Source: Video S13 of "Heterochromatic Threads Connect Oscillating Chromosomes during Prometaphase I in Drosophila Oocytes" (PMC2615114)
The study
The authors inject fluorescent labels into living Drosophila melanogaster oocytes and film chromosomes and spindle during prometaphase of meiosis I. They compare oocytes whose X chromosomes normally recombine (X/X) with oocytes in which X recombination is suppressed by a balancer chromosome (FM7/X).

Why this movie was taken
It is the X/X, structurally normal comparison for the early part of the sequence. An approximately stage 13 oocyte was dissected from a 2-3 day old female, placed in halocarbon oil and injected with OliGreen (DNA, green) and rhodamine-conjugated tubulin (microtubules, red); overlap looks yellow. Single panel, both channels merged. Frames in this study are maximum projections of 10 confocal planes 1 µm apart, about 40 s between frames, at 23-24°C. The printed clock runs from 0.00 to 63.77 min over 93 frames. No scale bar is visible in the first and last frames.

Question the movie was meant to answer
How do the DNA and tubulin signals change in shape, position and arrangement over time in a living X/X oocyte?

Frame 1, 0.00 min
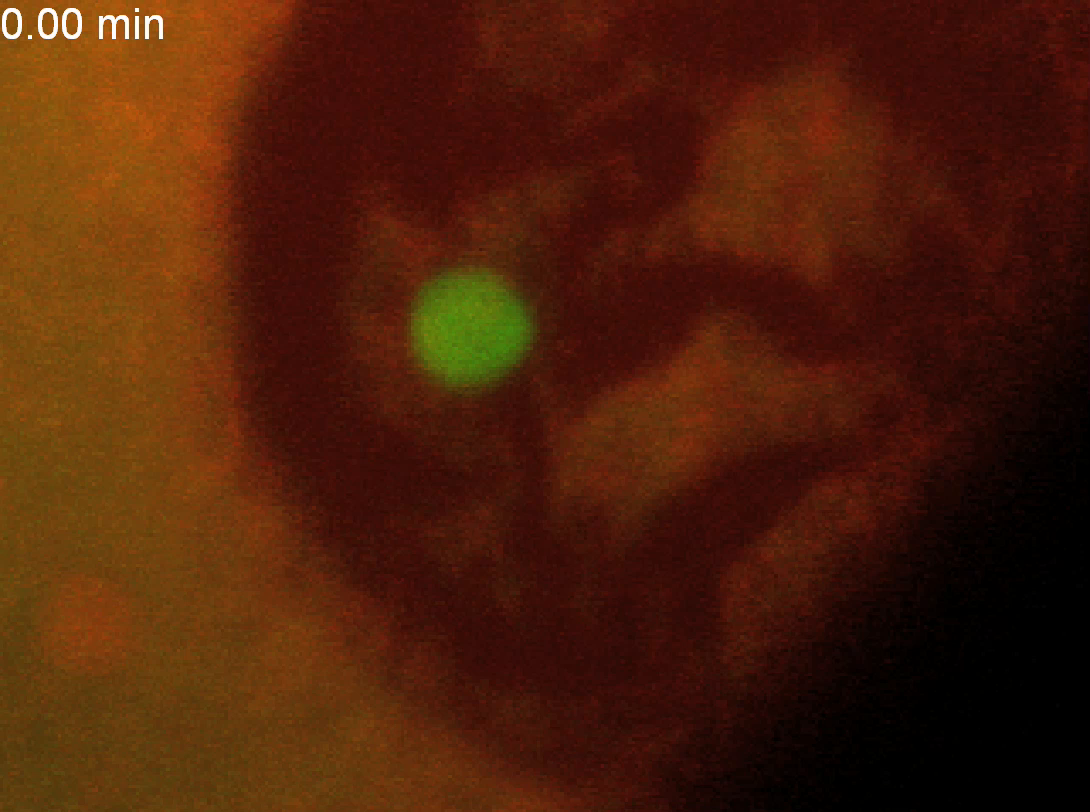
The meiotic machinery of a late-stage Drosophila oocyte is being filmed as it prepares for its first division. The homologous chromosomes are held in one compact mass, the karyosome, within the oocyte nucleus. From other work, once the nuclear envelope breaks down, microtubules gather around the chromosomes and, without centrosomes, motors and crosslinkers bundle them into a bipolar spindle. Crossovers and sister cohesion link homologs, so pulling toward opposite poles creates tension. Homologs without crossovers, such as the fourth chromosomes, rely on heterochromatin-based pairing. In this X/X oocyte the X chromosomes are free to recombine, so it provides the baseline for asking how chromosomes and spindle rearrange when X crossing over is not suppressed.

At the start, the chromosomes are still packed together: OliGreen marks one smooth, nearly round mass, with no separate chromosome projecting from it. The karyosome lies in a large, smooth-edged zone with only about half the tubulin signal of the cytoplasm beside it and very little OliGreen background. This zone is almost certainly the oocyte nucleus, whose unlabelled envelope still keeps most tubulin out, so the oocyte is probably just before envelope breakdown. The paler patches within its outline resemble cytoplasm and probably lie above or below the nucleus or fold into it. Tubulin forms no spindle or dense shell around the karyosome.

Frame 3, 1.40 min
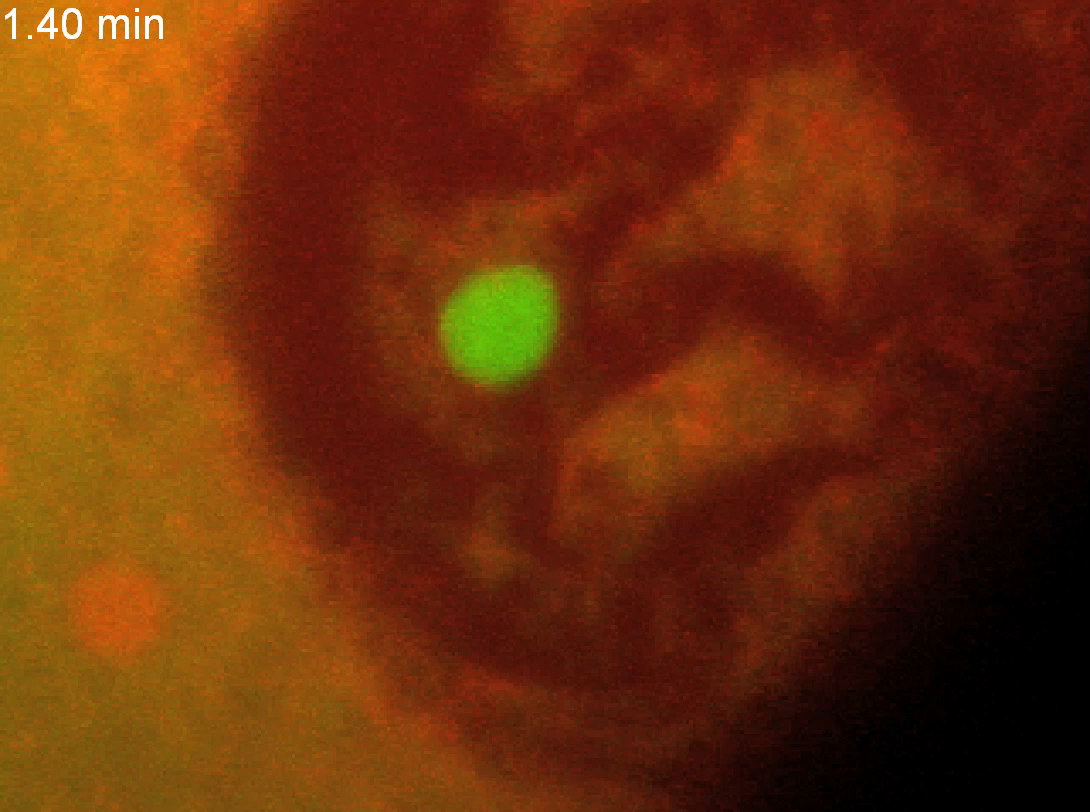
The chromosomes stay together as a single karyosome, and no spindle forms in these 1.4 minutes. OliGreen still marks one compact mass, now slightly flattened on one side, with no chromosome projecting from it. That small change could be the karyosome turning or beginning to reshape, so it is not yet evidence that homologs are moving apart. The karyosome also shifts by about a quarter of its width, while the nuclear border and the paler patches move much less, so it moves within the nucleus. With no microtubule bundles touching it, passive drift or flow of the nuclear contents is more likely than motor-driven pulling.

Tubulin shows no shell or fibers at the chromosomes. Both labels brighten broadly, in nucleus and cytoplasm alike, so dye spread or a detection change is likelier than polymerization. The nuclear zone keeps its smooth edge and stays at little more than half the cytoplasmic tubulin signal, so its envelope is probably still a barrier.

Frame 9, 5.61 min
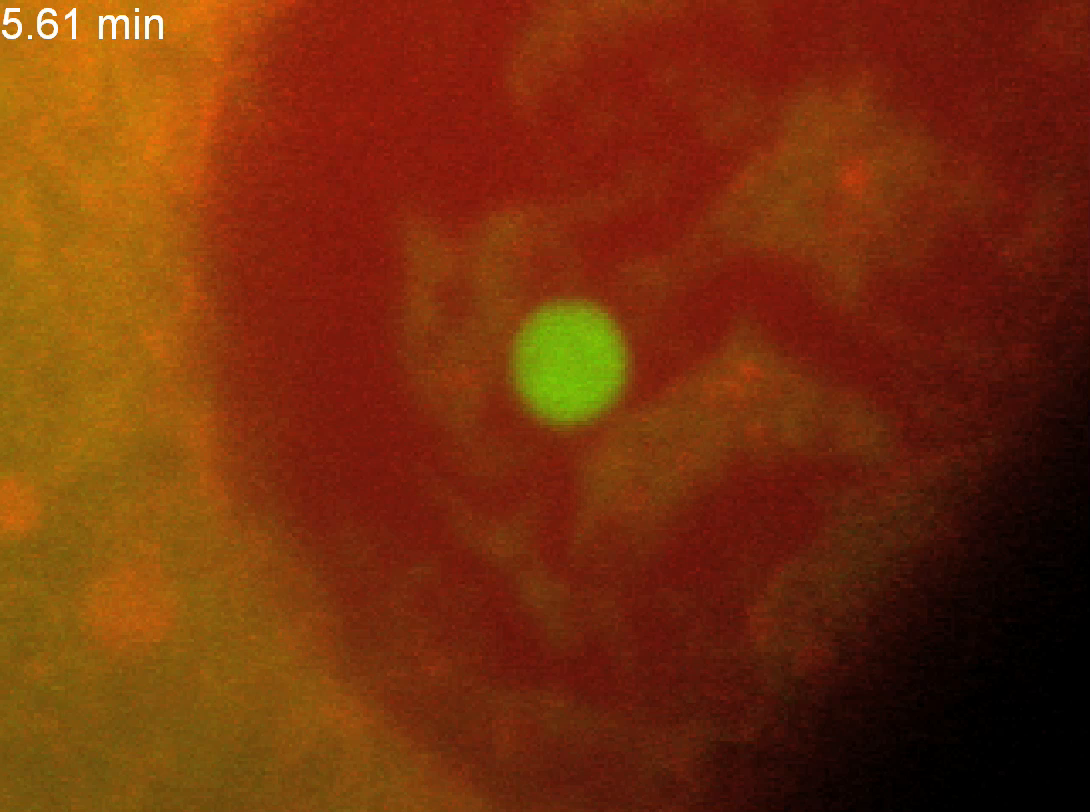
Free tubulin is probably entering the nucleus, an early sign that the envelope is becoming leaky. Tubulin in the nuclear zone climbs gradually, and faster after about 3.5 minutes, from little more than half of the cytoplasmic signal to about three quarters, while the adjoining cytoplasm does not brighten. This supports reading the zone as nuclear volume and makes a general focus or dye change less likely. The boundary persists and OliGreen signal stays low inside, so soluble tubulin may be passing while larger cytoplasmic material is still held back. The rise is smooth, without fibers, which suggests unassembled subunits rather than polymerization.

The chromosomes remain one karyosome, now rounder, so the earlier flattening was not homologs beginning to separate. The karyosome moves roughly two-thirds of its width, about four times as far as the surrounding patches, so whole-field drift cannot explain it. With no microtubules visible at its surface, local flow or loosening of its attachment inside the nucleus is a plausible guess.

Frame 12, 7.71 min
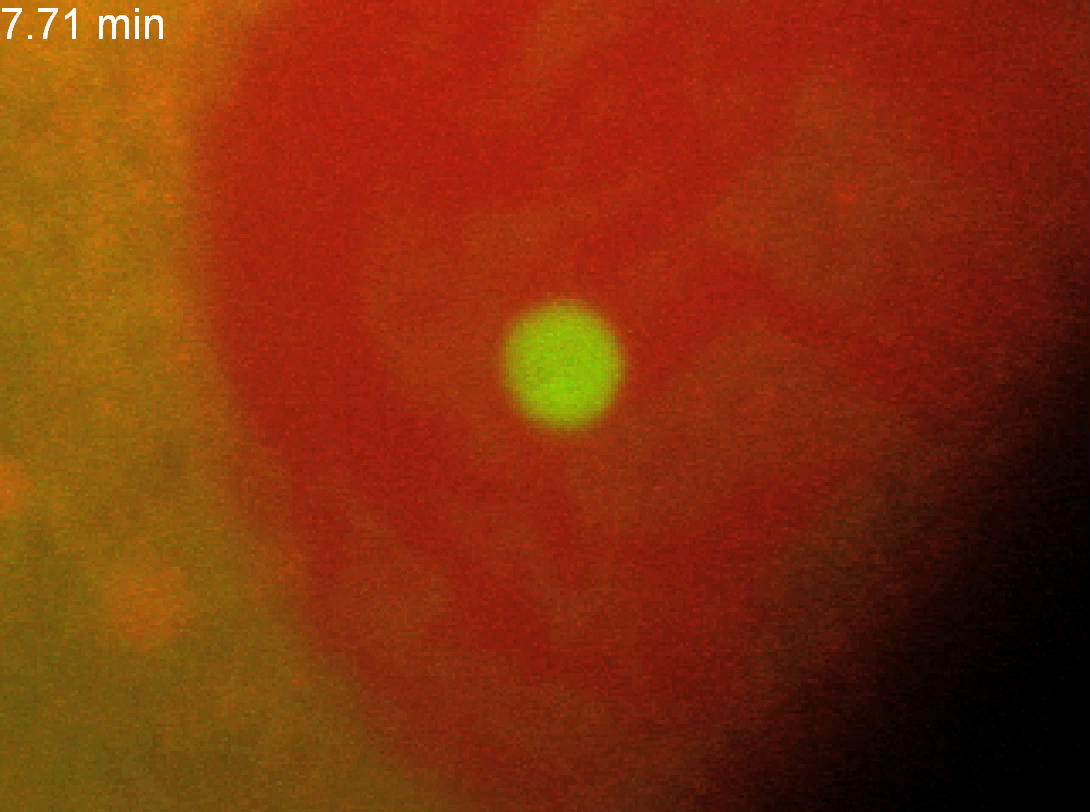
The nucleus is now filling rapidly with tubulin, so its envelope is probably becoming much more permeable. Tubulin signal in the nuclear zone rises at every step and by more each time, and by 7.7 minutes it has reached the cytoplasmic level. The adjoining cytoplasm does not brighten in parallel, which strengthens the case for entry through a leaking envelope over a general gain in signal. The outer boundary persists and the OliGreen-rich cytoplasm stays outside, so larger material is probably still held back by envelope remnants or slow mixing. The patches around the karyosome lose contrast and their edges soften, partly because tubulin rises around them; if they are cytoplasm overlying the nucleus or folded into it, they may also be dispersing.

The chromosomes remain one round karyosome with little net movement. It gains some tubulin signal, but so does everything around it, and no shell or fibers form: tubulin is arriving before visible microtubule assembly begins.

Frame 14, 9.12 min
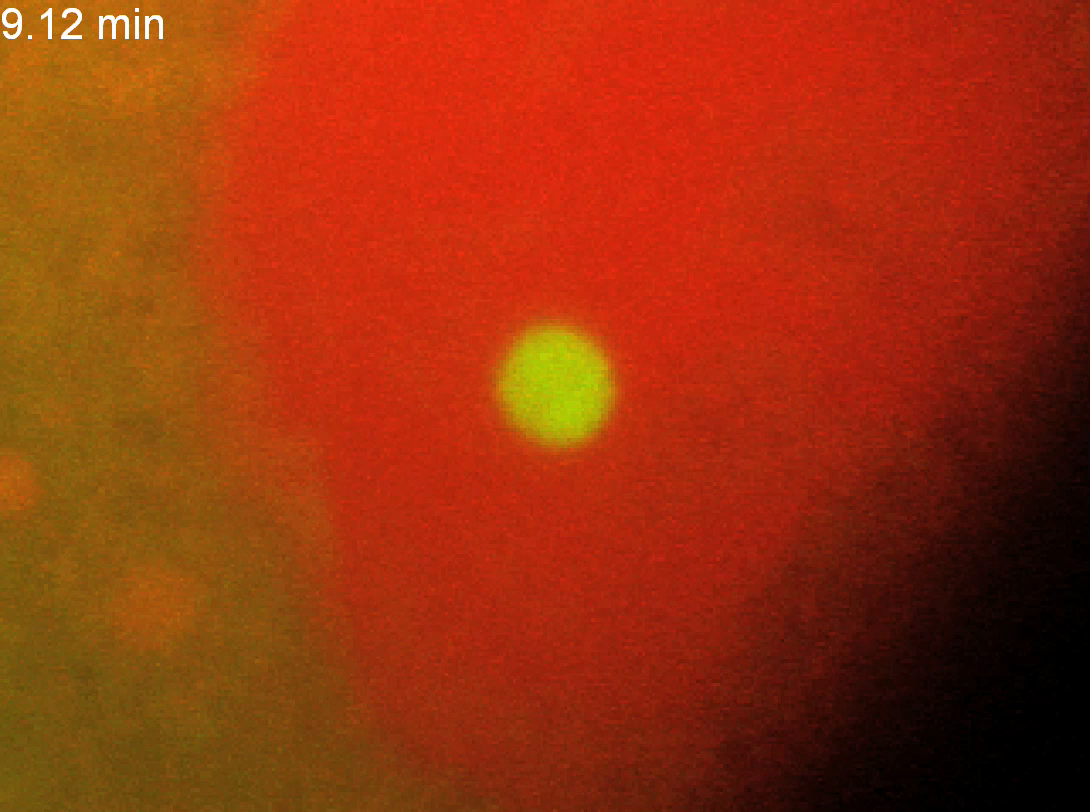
The nucleus now holds more tubulin signal than the cytoplasm beside it, so its envelope has probably broken down enough for tubulin to move in freely. Tubulin rises at each step across the whole nuclear space, to about 1.3 times the level of the adjoining cytoplasm, which changes little or dims slightly. Simple equalization would not overshoot. Yolk and organelles, if still excluded, would leave more room for soluble tubulin inside: in C. elegans oocytes free tubulin also concentrates in the nuclear volume at this stage, and organelle exclusion was sufficient to explain it without tubulin-specific binding (PMC11222656). The same is probably happening here.

The nuclear outline loses its smooth curve, turns angular, and retreats inward on the cytoplasmic side, leaving a blurred margin of mixed signal. The envelope is probably slackening or folding while its remnants still slow mixing of larger material. The inner patches nearly vanish, through dispersal, masking by tubulin, or both.

The chromosomes remain one nearly round karyosome, drifting about a fifth of its width. No tubulin shell or fibers surround it, so abundant tubulin still precedes visible spindle assembly.

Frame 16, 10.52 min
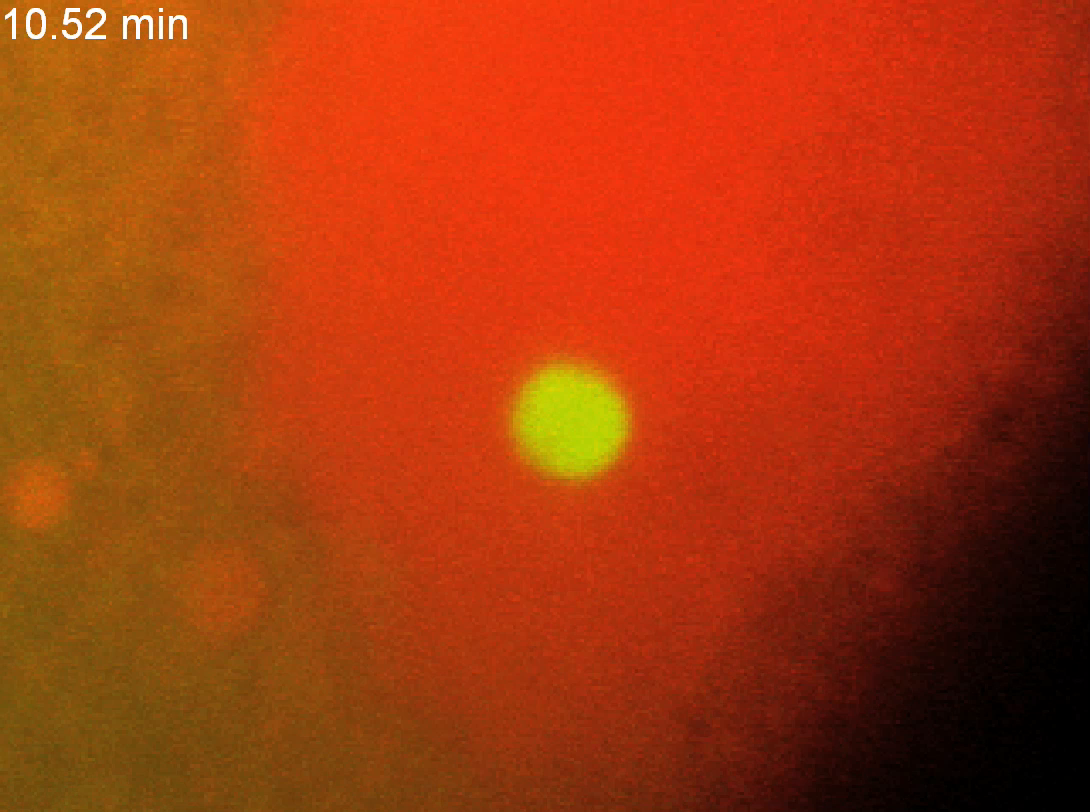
The former nuclear space is still gaining tubulin as its border with the cytoplasm breaks down. Tubulin rises throughout that space, apparently more slowly in the second half of the interval, which could mean that entry or retention is nearing a plateau, although near-saturated signal would also hide further gain. The cytoplasmic border becomes a wider, blurred band, and two round cytoplasmic bodies move toward the nucleus, the larger by about half a karyosome width. The cytoplasm is therefore probably pressing in on a slack or fragmenting envelope. Mixing remains incomplete, because the nuclear interior still has much less OliGreen background than the cytoplasm.

The chromosomes remain one round karyosome, which drifts about a third of its width, roughly along the border rather than with the larger body. Local flow inside the collapsing nucleus is a likely cause: tubulin still forms no fibers or shell at the karyosome that could pull it. Spindle assembly is not yet visible despite abundant tubulin, so supply alone does not appear to trigger it.

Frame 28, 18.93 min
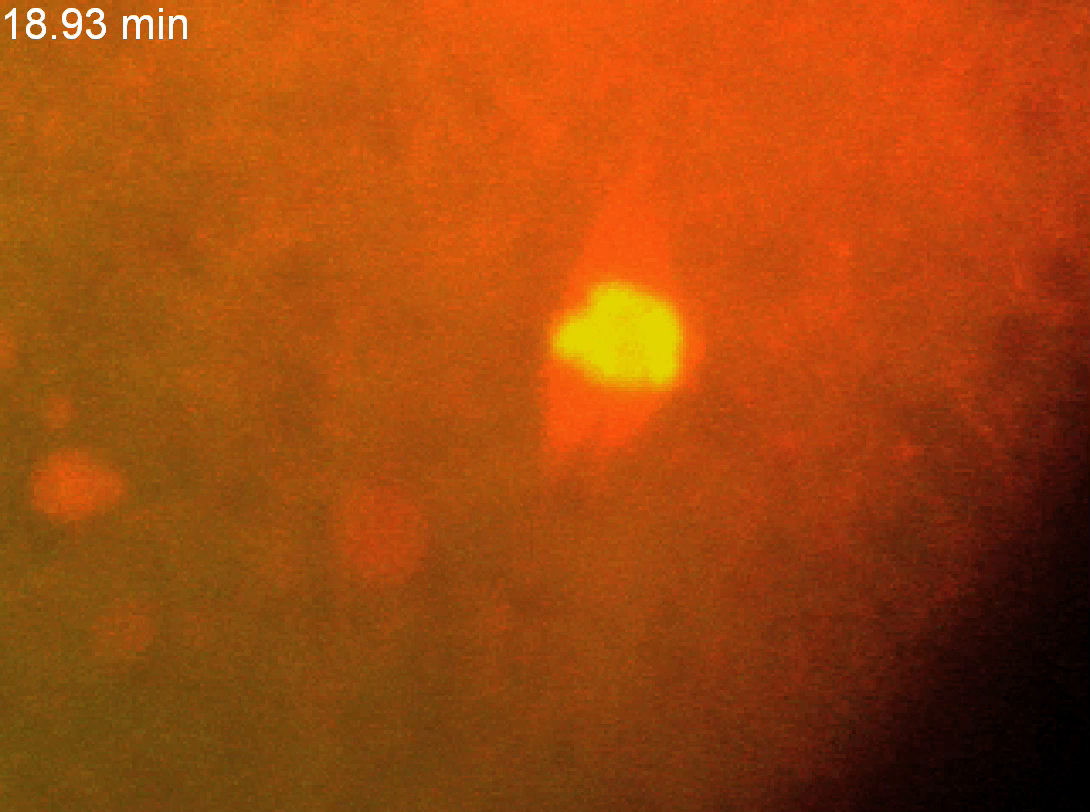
Microtubules are now assembling at the chromosomes, and a spindle is taking shape. By about 13 minutes the nuclear border has dissolved: OliGreen-rich cytoplasm mixes in while tubulin in the former nucleus falls toward the surrounding level. A distinct tubulin tuft appears on one side of the karyosome at 14.7 minutes; only 0.7 minutes later tubulin covers the karyosome and reaches out on the opposite side, and by 16.8 arrays extend both ways. Assembly begins as free tubulin is falling, so a local chromosome signal or incoming cytoplasmic factors probably trigger it; in other fly oocytes, bulk spindle microtubule assembly is likewise chromatin-driven (PMC3681601). At 18.9 one array is broad and splayed, the other fainter and tapered, so bundling into focused poles looks incomplete.

The karyosome starts to lengthen at 13.3–14.0 minutes, just before the tuft, when tubulin shows at most a thin, faint streak beside it; it then becomes notched and lobed. Its first loosening may therefore not need strong microtubule pulling, though microtubules too few to see could contribute. Its blunt projection points across the emerging spindle axis, so it is not evidence of homologs pulling poleward; reorientation of bivalents by new microtubules is likelier. Most of the karyosome's drift precedes visible microtubules, which again favours flow.

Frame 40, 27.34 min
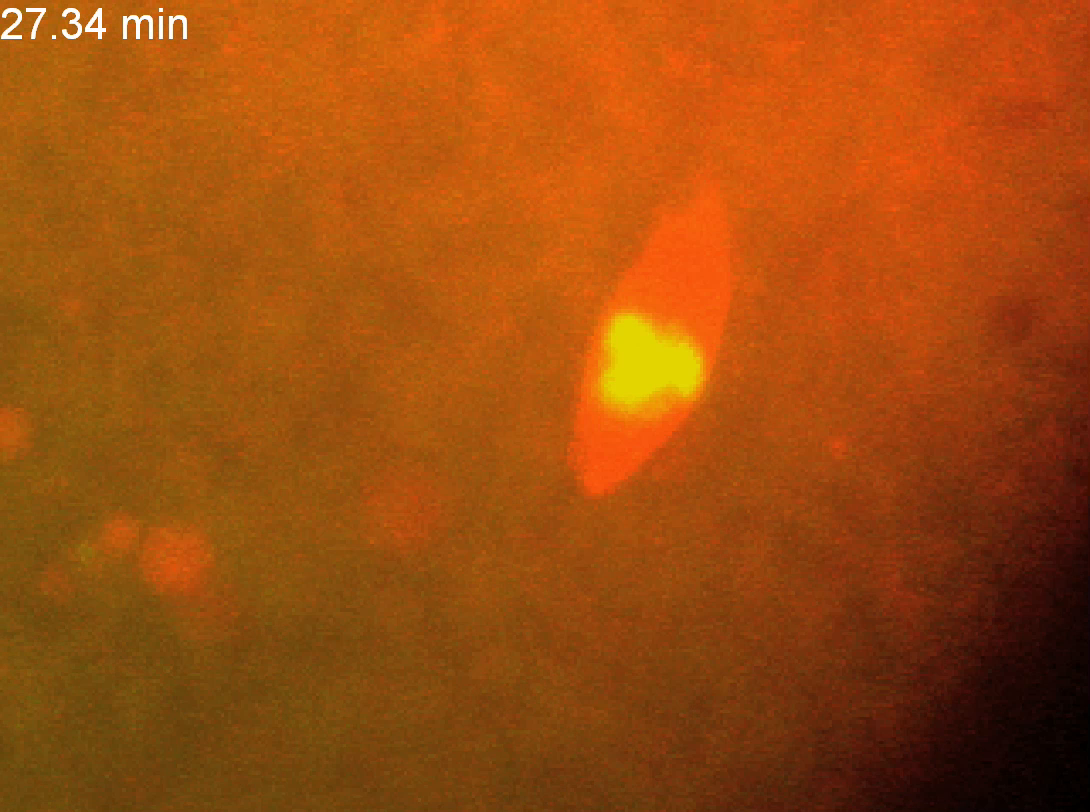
The oocyte is organizing its chromosome-centred microtubules into a bipolar spindle. The splayed array draws into a point by about 21.7 minutes, while the opposite, initially fainter half fills out and bulges on one side before tapering by 24.5. Tubulin then stands out sharply in a smooth spindle enclosing the karyosome. Overall length grows by only about a tenth while width falls by nearly a fifth, so bundling and pole focusing seem to dominate over lengthening. In other Drosophila work, the minus-end motor Ncd helps focus these acentrosomal poles (PMC3681601); it is probably acting here. The axis also tilts slightly, through uneven bundling or local flow.

The chromosomes remain one mass near mid-spindle but keep changing shape, and by 27.3 minutes the half that filled later is about a quarter longer than the other. The earlier sideways projection retracts, a small knob appears on the opposite side by 21–21.7 minutes, and broader lobes follow, one facing a pole and another pointing across the axis. Bivalents are probably shifting as microtubules engage them, or the mass is turning, but no chromosome has separated, so sustained poleward movement is not yet evident.

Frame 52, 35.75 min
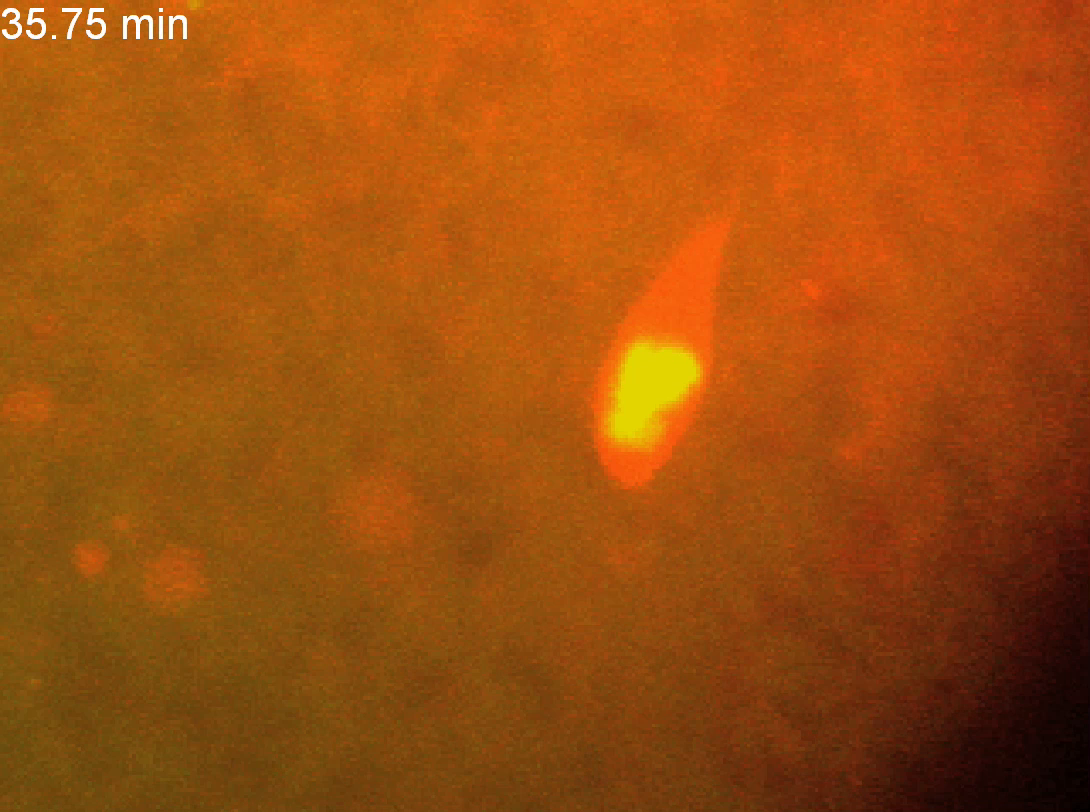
The spindle becomes lopsided as the chromosomes shift toward the pole that formed first. Between about 28.7 and 31.5 minutes the chromosome mass moves by roughly 0.4 of the original karyosome width toward that pole, whose tip hardly moves. Meanwhile the opposite half keeps extending, so the spindle is about a sixth longer by 30.8 than at the start of the interval. It then contracts by about a fifth by 33 and stays short. Most of this contraction is in the long half, but the half nearer the chromosomes also shrinks and ends little more than half as long as the other, with a blunt pole. Net microtubule loss or sliding inward could shorten the spindle, probably by shifting the balance between motors and crosslinkers, although tilting in depth could contribute.

The chromosomes begin as a block lying across the spindle. From about 31.5 minutes a lobe points toward the blunt pole and persists, and by 35.8 the mass is longer along the axis than across it. Kinetochore attachments may be turning bivalents poleward, or the whole mass may be rotating. The lobe itself grows little, so its closeness to the pole comes mainly from the shift of the whole mass and the pole's later retreat. No chromosome has separated.

